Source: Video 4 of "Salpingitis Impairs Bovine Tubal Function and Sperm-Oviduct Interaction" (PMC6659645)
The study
The authors collect oviducts from slaughtered cows in diestrus, grade them as healthy or as mildly, moderately or severely inflamed, and compare their structure, ciliary beating, particle transport and interaction with sperm, using histology, electron microscopy and live imaging.

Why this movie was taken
It is the severe-inflammation example for particle transport speed, used as a stand-in for oocyte and early embryo transport; a healthy control was filmed separately. A piece of ampulla was cut open lengthwise, pinned in a dish and kept at 37.5 °C. Polystyrene Dynabeads, 2.8 µm across, were added, the buffer was mixed gently by pipette, and filming began after 1 min of settling. Regions were chosen with two oviductal folds in view; beads were tracked as they moved between folds. Bright-field, greyscale, 20x water-immersion objective, no fluorescent label, single panel. The printed clock runs from 0 to about 9.9 s; whether it is real or playback time is not stated. No scale bar.

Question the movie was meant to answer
How do the beads move along the surface of a severely inflamed ampulla, and how fast and how uniformly?

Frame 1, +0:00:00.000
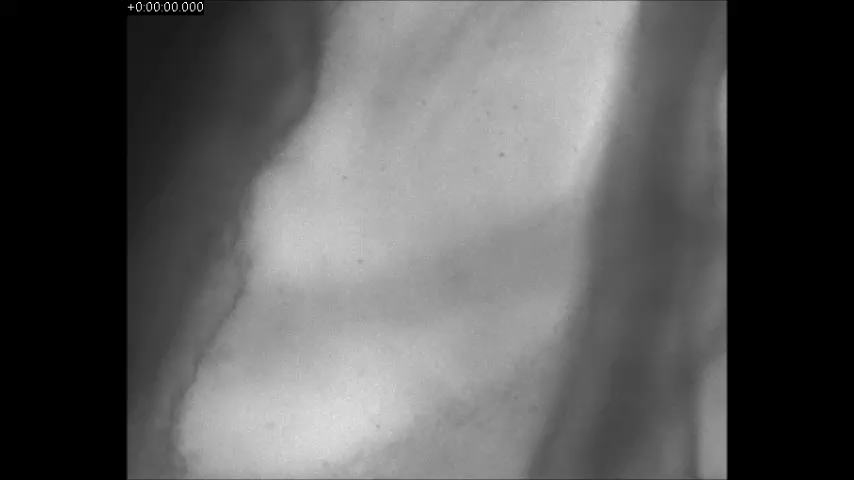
The ampulla is the wide stretch of oviduct where fertilisation takes place, and its lining is thrown into tall mucosal folds covered by ciliated and secretory cells. In a healthy oviduct, the cilia beat in coordination, mainly toward the uterus, and push the secreted fluid and mucus that help carry the oocyte-cumulus complex and early embryo. The 2.8 µm beads have no motility of their own, so any sustained, directed travel would report flow driven by cilia. With the tube opened and pinned, muscular squeezing should contribute little. Severe inflammation could weaken this transport through loss of ciliated cells, disordered beating or thickened secretion; bead paths can show the deficit but not easily which cause is responsible.

Here one broad fold crosses the field, flanked by darker grooves, with part of a neighbouring fold beyond one of them. Its epithelial margin is sharp along only part of one side, since the curved surface leaves the focal plane elsewhere. Sparse dark specks lie scattered over the fold rather than gathered into a stream; most are probably beads, though shed cells or debris could look similar. Individual cilia are not resolved, and a single frame cannot tell drifting beads from stuck ones, so transport remains untested.

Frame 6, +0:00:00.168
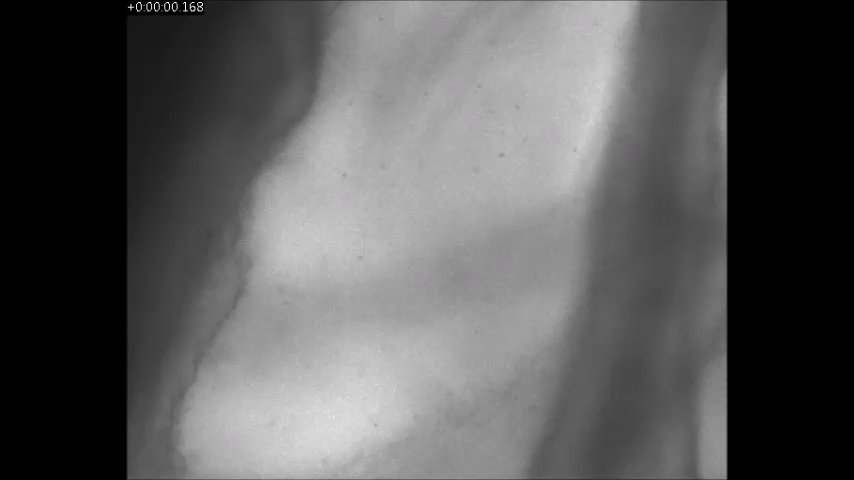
The fluid over this fold is already carrying some beads along, but unevenly, as patchy ciliary drive would produce. Two specks on the upper part of the fold travel roughly along its long axis, the faster by about two bead widths, which is probably too far for Brownian motion of a 2.8 µm sphere if the clock is real time. Others nearby creep by a fraction of that, and the darkest one does not move. The fold outline also holds still, so the tissue is not drifting with them.

The immobile particle may be caught in mucus or on epithelium, or may be debris. Unequal speeds could reflect local differences in ciliation or beating, but beads at different heights above the cilia would also separate this way, and residual flow from mixing is not excluded. Nothing has crossed between folds yet, and the uterine direction is not marked, so this short interval shows heterogeneous local movement, not effective transport.

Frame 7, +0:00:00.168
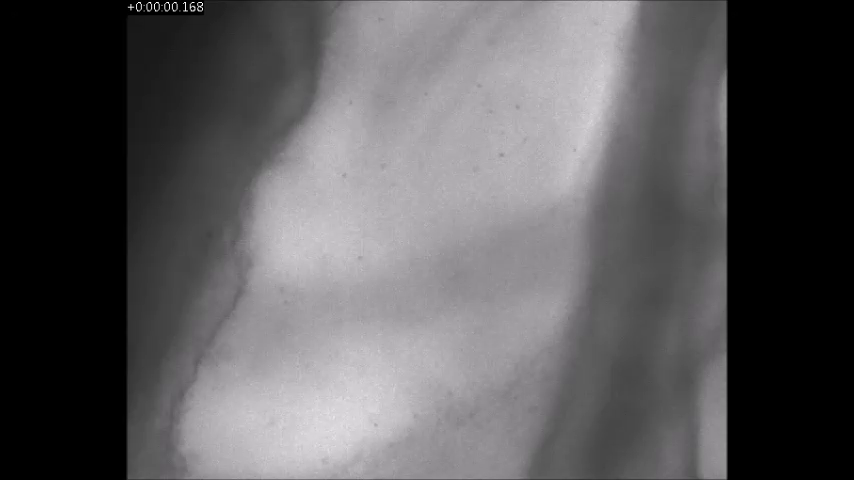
No measurable transport can be read from this interval, because both frames carry the same clock time. The beads over the fold keep their positions, including those described earlier as moving, and the fold's margin is unchanged. This does not show that flow has stopped, since the two frames probably represent the same or nearly the same instant.

Several faint specks on the lower part of the fold become clearer, and the fine texture along the epithelial edge changes, but this is most likely image compression rather than beads arriving or cilia beating. It sets a caution for the earlier note: the faster displacement of about two bead widths still suggests flow, whereas the slight creep of neighbouring specks is weaker evidence for uneven ciliary drive. Whether this inflamed epithelium sustains directed transport, or carries beads between folds, still has to be judged from longer tracks.

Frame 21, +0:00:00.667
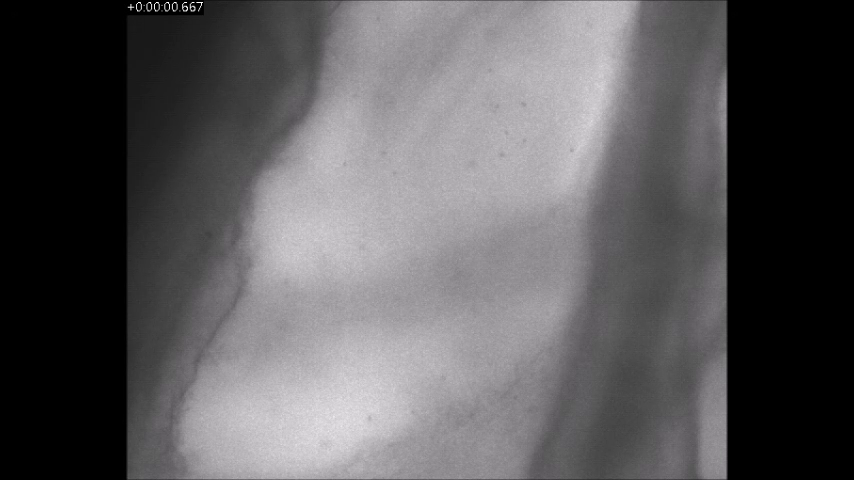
Fluid over the inflamed fold is moving in a sustained but very uneven way, which supports the first reading of patchy transport. The fastest bead, faint and well inward on the upper fold, advances seven to eight bead widths toward the far end, at roughly 40 µm/s if the clock is real time. Another upper-fold bead and one on the lower fold gain between four and five, and several beads nearer the sharp epithelial margin two to four. Their gradual, one-way progress argues against Brownian jitter.

Most head toward the same end of the fold, but their paths diverge slightly, and the darkest particle and one close neighbour stay put. Moving beads passing near fixed ones suggest that the fixed ones adhere to mucus or epithelium, although differences in height above the cilia could also contribute. Residual cilia probably drive the flow, but residual mixing currents remain possible. The previous note was too cautious about the slower beads, since their creep now adds up to real displacement. No bead visibly crosses between folds.

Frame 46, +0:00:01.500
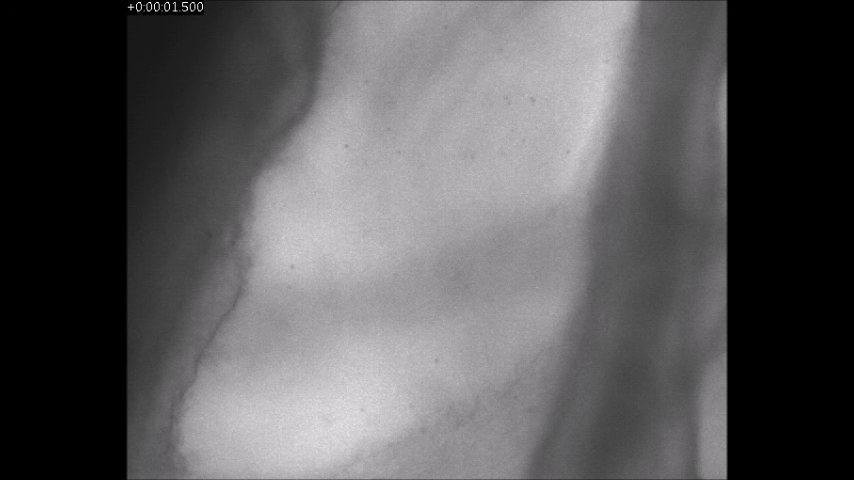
Flow over the inflamed fold stays directional but divides into regions of very different speed and heading, so local drive persists without acting as one uniform stream. The fastest particle is a dark bead or small clump that enters at the fold's lower end. It covers about eleven bead widths in the last 0.6 s (very roughly 55 µm/s if the clock is real time) and brakes as it swings from a diagonal path onto the fold's long axis. Beads on the upper fold toward the sharp epithelial margin gain four to six widths (15–20 µm/s), while one near the far end gains nearly ten and is also slowing. Beads nearer the opposite groove go about half as far as the margin-side beads and veer toward that groove, and one close to it barely shifts, slightly the other way.

Patches of ciliated cells beating with different strength or direction could produce this, though fold curvature, bead height and leftover mixing currents could too. One bead sharpens as it travels and several mid-fold particles blur while the tissue margin stays in focus, which suggests movement in depth. Some particles I read as adherent may therefore have been slow, suspended beads. None visibly crosses between folds.

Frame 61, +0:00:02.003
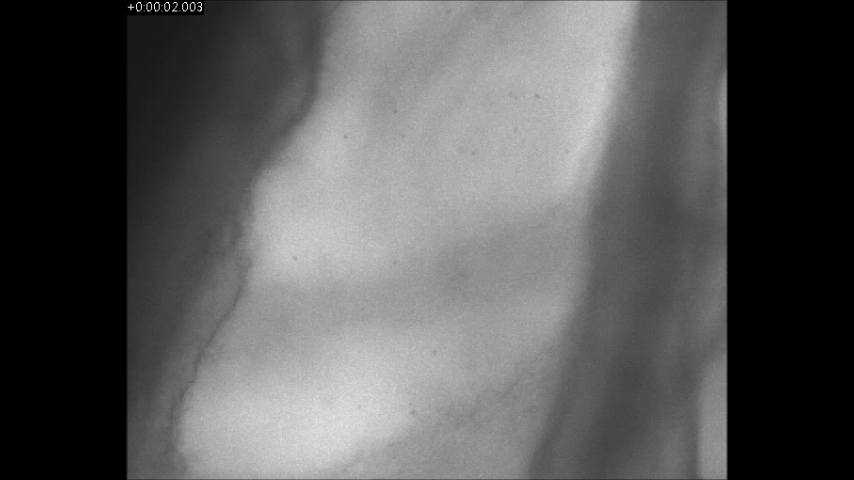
The inflamed fold keeps the same patchy but orderly flow, now with a clearer speed gradient across it. The fastest beads, on the upper fold some way inward from the sharp margin, advance about four bead widths along the fold (roughly 20 µm/s if the clock is real time). Beads nearer the margin cover about half that, without obvious stalls. Toward the opposite groove, the paired specks drift slowly sideways, one bead stays almost still, and another shifts about one width the other way.

This lasting pattern suggests that local ciliary drive differs between patches, with slow or recirculating fluid beside the groove. Uneven ciliation, poorly aligned beating or thick mucus could each produce it. Differences in bead height remain a rival explanation, as does convection in the warmed dish. Mixing currents seem less likely after the settling minute. Beads travel along the fold, but none visibly crosses to its neighbour.

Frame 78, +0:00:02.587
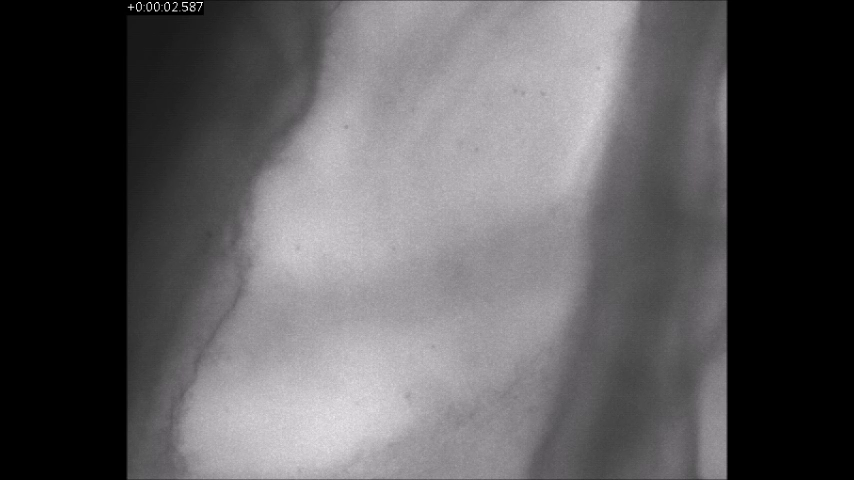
The slow zone beside the opposite groove now looks more like a local eddy than still fluid, which strengthens the recirculation reading. The paired specks drift a little over one bead width diagonally toward that groove, while the bead nearest it moves a similar distance back, inward and against the main flow. Patches of cilia beating in conflicting directions could drive this, but so could return flow along the groove wall.

The main stream persists toward the same end of the fold and is picking up speed on the upper fold, where two beads well inward from the sharp margin gain about six and seven widths (very roughly 27 and 33 µm/s if the clock is real time). Beads nearer that margin cover only about two. On the lower fold, the dark bead or small clump that entered so fast advances four (about 20 µm/s), still slowing, while its neighbours move one to two. Its change of speed is gradual, as expected of a particle carried from one region of averaged ciliary flow into another. Such contrasts over short distances fit patchy drive, though bead height could still explain them. No bead visibly crosses between folds.

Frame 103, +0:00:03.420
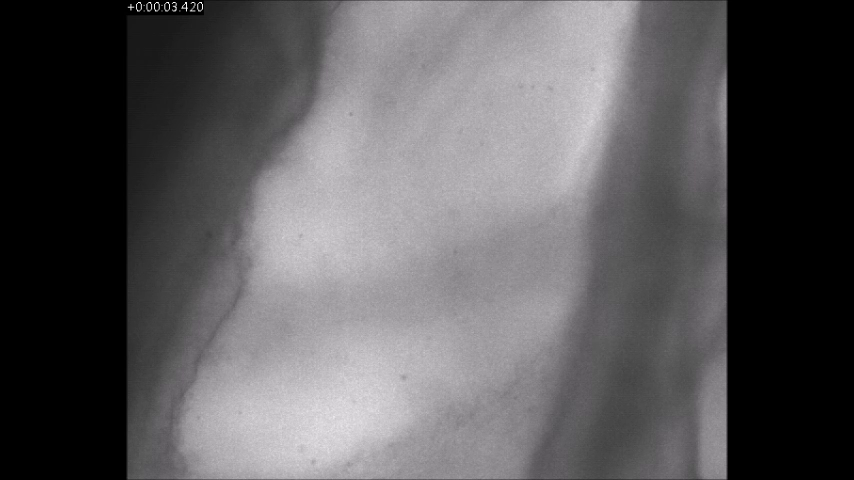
The main flow over the inflamed fold is steady in time but strongly uneven in place, which suggests that the underlying drive, probably the combined beating of many cilia, is not failing intermittently. Two beads in the middle of the upper fold race nine and eleven bead widths toward the far end (very roughly 30–40 µm/s if the clock is real time), having crossed the fold's middle at about half that speed. The dark bead or small clump on the lower fold advances nearly five (about 16 µm/s), and beads nearer the sharp margin cover about three. None of these stalls or surges abruptly, so the unevenness lies between places or heights more than in time.

Toward the opposite groove, the paired specks and their neighbour move about two to three bead widths diagonally, along the fold and toward the groove. The bead nearest the groove edges one to two widths inward and no longer backward, so its path is curving. The pair also spreads, consistent with local shear. Such convergence implies fluid turning up or down, or beads at different heights in opposing layers. No bead has traced a full loop, so the eddy remains a possibility; conflicting ciliary patches or return flow could both cause it. No bead visibly crosses between folds.

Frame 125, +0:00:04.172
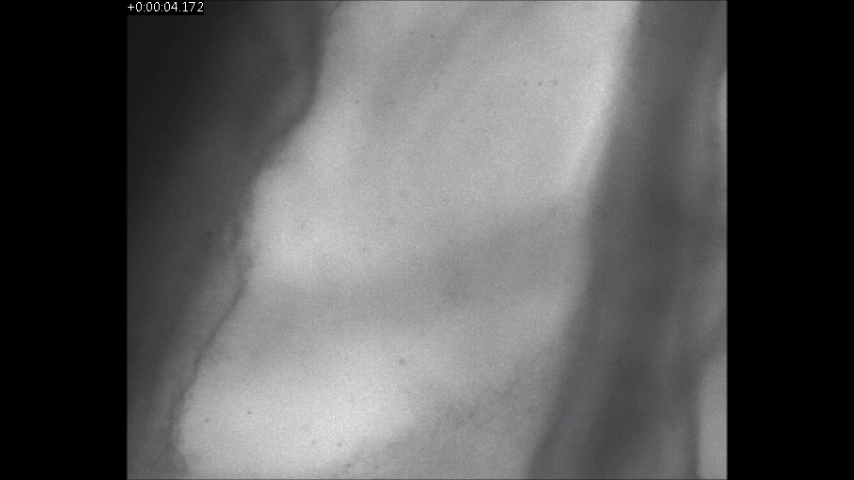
The inflamed fold still drives fluid along its length, but on the lower fold the stream now shows convergence too. The dark bead or small clump again gains about four bead widths, very roughly 15 µm/s if the clock is real time, and beads closer to the fold's lower end advance about five. Meanwhile, two beads beside the sharp margin drift inward across the fold by about two widths, with little progress along it.

Nearby fluid being drawn into a faster lane could explain this, as could a patch of cilia beating off-axis. Converging paths also imply vertical flow, or beads at different heights, so they do not prove misaligned cilia.

On the upper fold, the fast mid-fold lane continues, with beads gaining five to eight widths, while beads on either side gain only two to four. The paired specks move diagonally and spread further apart, supporting persistent shear. The bead nearest the opposite groove has turned from backward travel to forward, completing roughly a half turn, and another bead runs inward from the groove rim at the far end, across the stream. The fluid beside that groove is therefore turning, which gives the recirculation reading real support without showing a closed eddy. My description of margin beads as simply moving along the fold does not hold for its lower end. No crossing between folds is visible.

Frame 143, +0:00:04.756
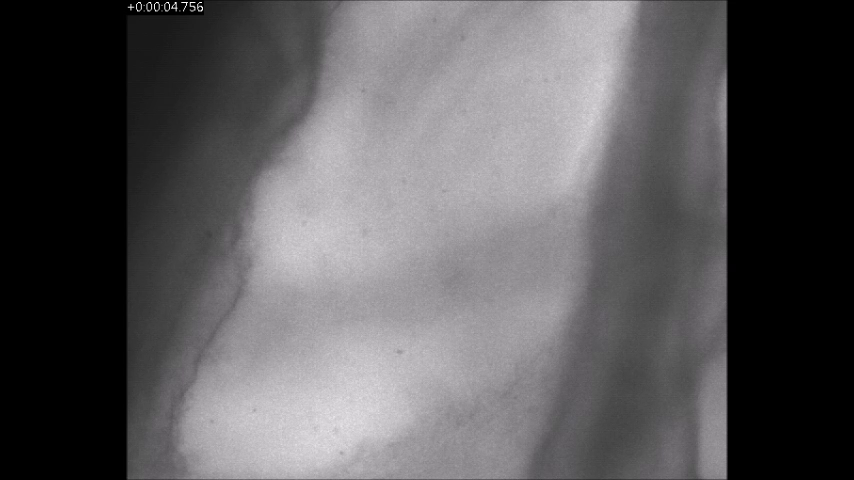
The inflamed fold keeps its uneven forward flow, and its upper part now reveals a narrow fast lane. One bead shoots nearly fourteen widths in this interval (very roughly 65 µm/s if the clock is real time), running diagonally along a shallow crease toward the far end and slowing as it goes. It is the fastest bead so far, yet another upper-fold bead on the opposite-groove side of its path gains only about two widths. Strong local ciliary drive, a bead riding higher above the surface, or flow channelled by the crease could each produce such a contrast.

The sideways drift beside the lower sharp margin persists, so it is probably a standing local pattern. Two beads there move inward by little more than a width, with almost no progress along the fold, while beads farther in travel three to four widths lengthwise. Just above, one bead near the margin creeps about one width.

The dark bead or clump advances only two to three widths, without stalling. The paired specks still move slowly and diagonally. Neighbouring ciliary patches that differ in strength or beat direction could maintain this pattern. No bead visibly crosses between folds.

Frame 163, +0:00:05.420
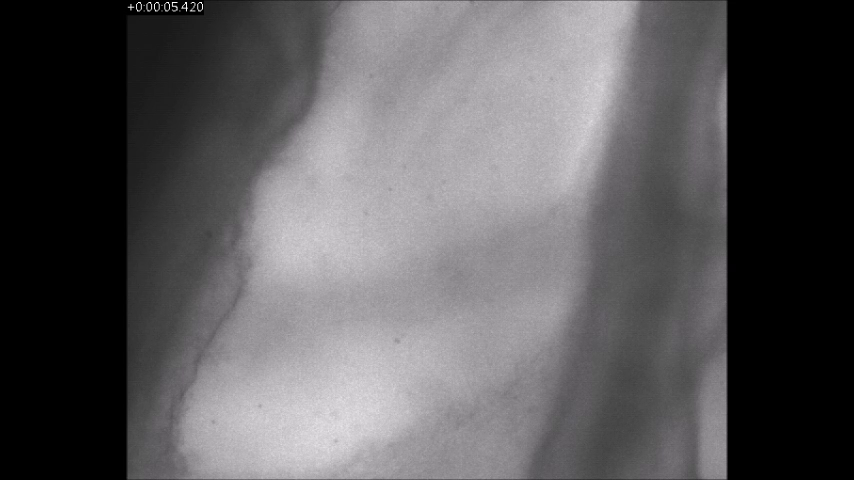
The inflamed fold still moves fluid along its length, but a bead's speed now appears to depend on where it has travelled. The dark bead or clump on the lower fold gains only a little under three bead widths, roughly 12 µm/s if the clock is real time, compared with about 15 µm/s earlier. It moves smoothly, so it has probably entered weaker flow rather than sticking. The very fast upper-fold bead also keeps slowing, to about 40 µm/s on average, as it nears the far end, while another bead higher up the fold than the dark one advances about four widths, at about 16 µm/s.

Weaker ciliary drive along the path could slow these beads, but so could a change in height, since Dynabeads are denser than water and sink gradually. A small faint bead slides sideways toward the sharp margin, almost at right angles to the dark bead's path, and is closing on it.

Beside the lower sharp margin, one bead drifts about two widths, inward and slightly along the fold, while its outer neighbour barely moves, so that slow zone persists. Nearer the opposite groove, one of the paired specks has almost stopped. No bead visibly crosses between folds.

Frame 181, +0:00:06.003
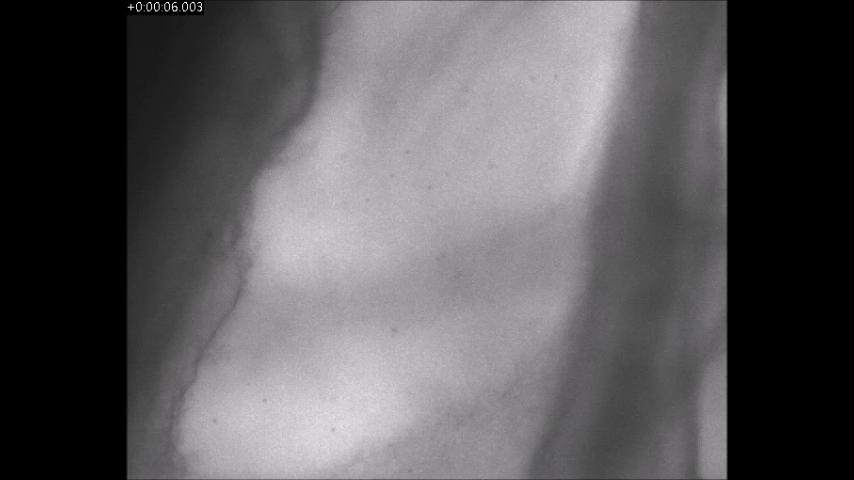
The inflamed fold still carries fluid along its length, with flow weakening fairly smoothly across its upper half. Three beads toward the sharp margin advance about three and a half widths (roughly 17 µm/s if the clock is real time), and two a little farther inward only about two. A bead nearer the opposite groove creeps about one width, slightly inward. A graded decline is what viscous coupling would produce between strongly and weakly driven regions, so bead tracks alone may blur the borders of any poorly ciliated patch.

The dark bead keeps its reduced pace of roughly 12 µm/s, which favours steady, weaker flow over progressive sinking or trapping. The small bead sliding sideways meets it and the two images merge, without either being visibly deflected. Beside the lower sharp margin, the inner bead now moves diagonally, gaining along the fold as well as inward, while its outer neighbour scarcely moves; "mostly inward" no longer describes that drift.

Of the paired specks near the opposite groove, one keeps creeping while the other is nearly still, so their separation now reflects a stagnant spot as much as shear. No bead visibly crosses between folds.

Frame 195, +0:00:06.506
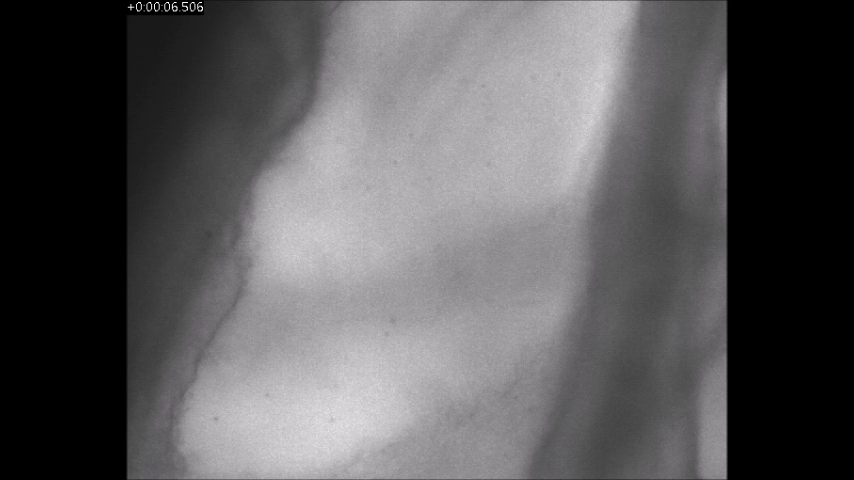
The inflamed fold keeps its smooth, uneven flow, and the upper stream is speeding up along its course. Of three beads at similar distances from the sharp margin, the leading one advances about four widths (very roughly 24 µm/s if the clock is real time) and the two behind it about three, widening the gap. Stronger ciliary drive farther along the fold could stretch the stream this way, with fluid drawn in from the sides or above, but the leader may simply ride at a different height. My previous note, which grouped these three at one speed, missed this difference along the stream.

The small bead that met the dark one now emerges on its other side, still sliding toward the sharp margin, while the dark bead continues along the fold at about 14 µm/s. Two beads taking such different headings through one place probably lie at different heights, so the flow is likely layered and not every contrast in direction needs misaligned cilia beneath it.

Beads toward the opposite groove shift about one width or less, so the slow zone persists. At the lower sharp margin, the outer bead still hardly moves. No bead visibly crosses between folds.

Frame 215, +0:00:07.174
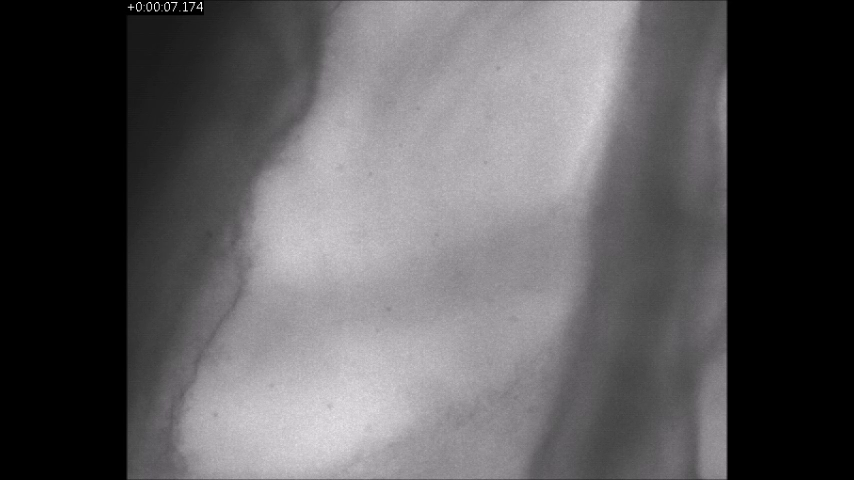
The inflamed fold keeps its smooth flow, and the upper stream goes on stretching along its course. The leading bead of the upper three advances about seven widths (very roughly 29 µm/s if the clock is real time) and the next one behind four to five (about 19 µm/s), so their gap widens again. Both are slightly faster than before, which suggests that they are entering stronger flow rather than simply riding at fixed different heights, although rising farther from the surface would look similar. A better test will be whether the follower matches the leader's speed on reaching the same place.

Farther along the upper fold, another bead travels between five and six widths diagonally toward the opposite groove, yet one nearby in the slow zone shifts less than a width. Ciliary patches differing in strength and beat direction remain a plausible source.

The dark bead holds near 13 µm/s. The small bead that crossed its path keeps moving toward the sharp margin but is beginning to turn forward, and the outer bead at the lower sharp margin creeps about one width along the fold. No bead visibly crosses between folds.

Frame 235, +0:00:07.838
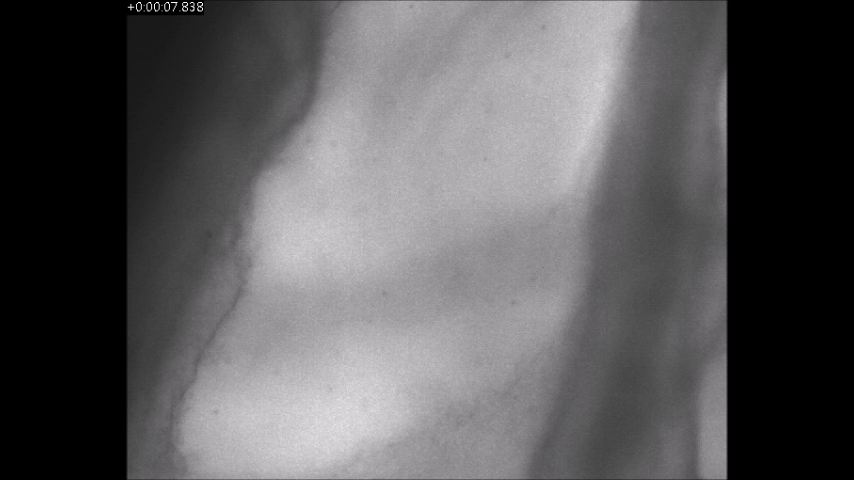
The upper stream passes the test set earlier: the follower speeds up on reaching stronger flow, gaining about seven bead widths (roughly 28 µm/s if the clock is real time), much as the leader did at that stretch, while the leader gains about eight. An earlier bead also accelerated along the same path. Speed therefore depends on place and lasts for seconds, as steady, local ciliary drive would produce, although a rising path shared by all three beads could do so too.

The lower half shows a broad band of nearly even flow. The dark bead and others, spread from nearer the sharp margin to well across toward the opposite groove, each advance about four widths (roughly 17 µm/s). The dark bead has thus quickened. Shared speed over that breadth suggests that viscous coupling blends the output of many ciliated cells, so patchiness there is milder than I implied.

The slow zone by the opposite groove belongs mainly to the upper fold, where two beads barely shift, but on the lower fold one bead close to that groove now veers toward it. At the lower sharp margin, the outer bead is still almost stationary, consistent with weak local drive or a position close to the epithelium. No bead visibly crosses between folds.

